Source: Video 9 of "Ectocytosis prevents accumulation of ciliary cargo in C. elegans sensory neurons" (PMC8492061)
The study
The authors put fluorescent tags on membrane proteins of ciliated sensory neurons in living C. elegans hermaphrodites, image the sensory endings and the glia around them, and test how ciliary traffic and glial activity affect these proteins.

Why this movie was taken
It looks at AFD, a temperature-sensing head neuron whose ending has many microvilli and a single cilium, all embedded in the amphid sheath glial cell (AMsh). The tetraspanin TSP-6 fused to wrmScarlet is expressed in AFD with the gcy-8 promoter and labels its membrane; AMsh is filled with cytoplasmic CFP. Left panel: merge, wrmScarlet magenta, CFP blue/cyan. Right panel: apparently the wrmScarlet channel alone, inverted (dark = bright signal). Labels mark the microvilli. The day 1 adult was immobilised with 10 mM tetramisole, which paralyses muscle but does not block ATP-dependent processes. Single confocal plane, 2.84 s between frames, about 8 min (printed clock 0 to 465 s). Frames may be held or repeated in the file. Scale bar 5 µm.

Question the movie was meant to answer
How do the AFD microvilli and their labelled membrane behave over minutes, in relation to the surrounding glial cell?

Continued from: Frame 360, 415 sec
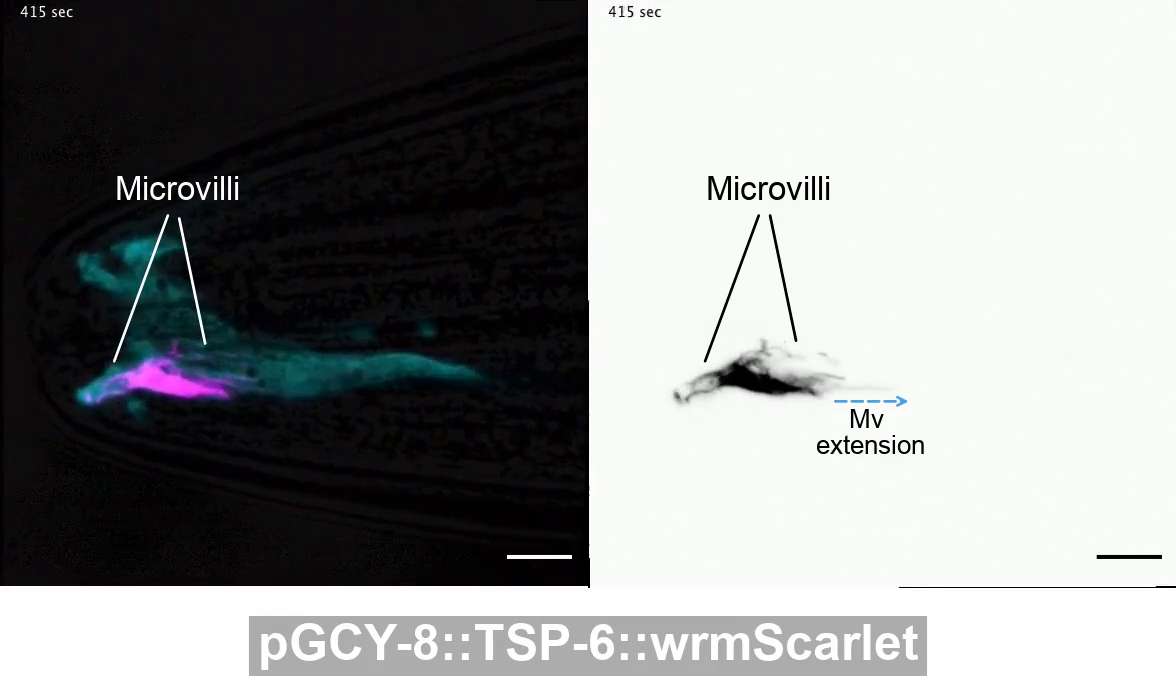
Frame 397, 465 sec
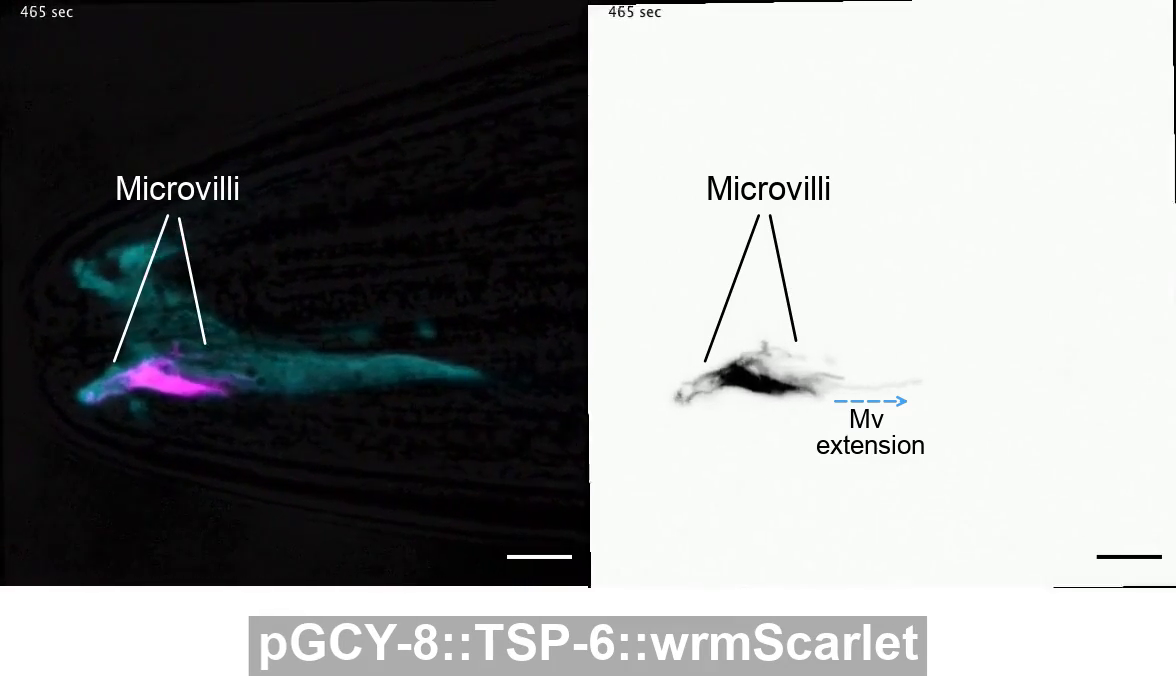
The returning speck now runs along AMsh toward the cell body while AFD's rear microvillus resumes growth. It passes the faint patch behind the upper microvilli at 420-425 s, leaving that patch in place, and reaches about 3 µm beyond it by 430 s. It then travels some 13 µm farther by 460 s at about 0.4 µm/s, near the edge of the AMsh outline, and at 465 s is barely detectable where AMsh tapers out of view. Its speed matches the first piece's run and fits motor-driven transport. Because this speck had earlier come in from behind, its departure is not evidence of a new release from AFD; it could be a glial vesicle or a vesicle in AFD's dendrite.

The rear microvillus gains about 2 µm, roughly half of it by 430 s, and keeps creeping until about 455 s, ending with a curved tip, while its neighbour's reach stays fixed. It ends about 6 µm beyond that neighbour and releases no visible piece. A gain spread over 40 s would fit slow actin assembly or steady glial pulling.

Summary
AFD senses temperature through microvilli buried in the AMsh glial cell, and TSP-6 shows that this membrane is remodelled within minutes. From 0 to 105 s fine microvilli bent, and one upper microvillus shortened by about 0.5 µm. At 130 s a small TSP-6 piece appeared behind the rear microvilli. It crept backward, then ran toward the cell body at about 0.4 µm/s within the AMsh outline by 165-185 s, and was lost where the process leaves the plane. Later specks moved both ways. One came toward the nose (240-260 s), paused beside the upper microvilli for 20 s and went back; two more came in at 0.6-1 µm/s (350-385 s), and one of these left again, at about 0.4 µm/s, from 415 to 460 s. From about 290 s one rear microvillus lengthened in bursts (to 315, 340-380 and 415-455 s), ending roughly 6 µm beyond its neighbour without visible release. Actin growth or glial pulling could lengthen it, and motors probably carry the specks, but none of these was labelled.

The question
The movie answers partly. It shows clearly that AFD microvilli are dynamic: single ones bend, shorten and lengthen while their neighbours keep their reach. It gives moderate evidence for one release: the 130 s piece appears at the microvilli with nothing approaching beforehand, then moves away. The break is not seen, and the visible rear tip does not shorten. The later departing specks had first arrived from the cell-body side, so they do not count as releases. Other work finds AFD fragments leaving about 0.8 times per minute and moving down AMsh at about 1 µm/s (PMC8079151). Entry into AMsh is likely for the first piece but unproven, because one plane cannot separate glial cytoplasm, the pocket around AFD and AFD's own dendrite. AMsh's role is untested, since nothing perturbed it.

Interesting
1. Specks travel toward the microvilli, wait and reverse. This could be membrane delivery in AFD's dendrite, or glial vesicles shuttling. Lateral swings across the AMsh width suit glia for the first piece. Sure of the movement, unsure of the compartment. Test: fast z-stacks with AMsh membrane and AFD dendrite markers, and motor loss in AMsh only, then AFD only.

2. The longest microvillus shed nothing visible over nearly three minutes, so length alone may not trigger scission. Low to moderate confidence, from one example. Test: volumetric imaging with AFD actin and AMsh membrane markers, with and without blocking glial engulfment.

3. AFD's near-saturated core shrinks from about 12 to 6 µm² and total TSP-6 signal falls by roughly a fifth, gradually. The glial CFP does not fall. Bleaching of wrmScarlet or slow focus drift is likelier than membrane loss, since few pieces leave and the opposite AMsh changes outline. Low confidence. Test: z-stacks with a bleaching control.

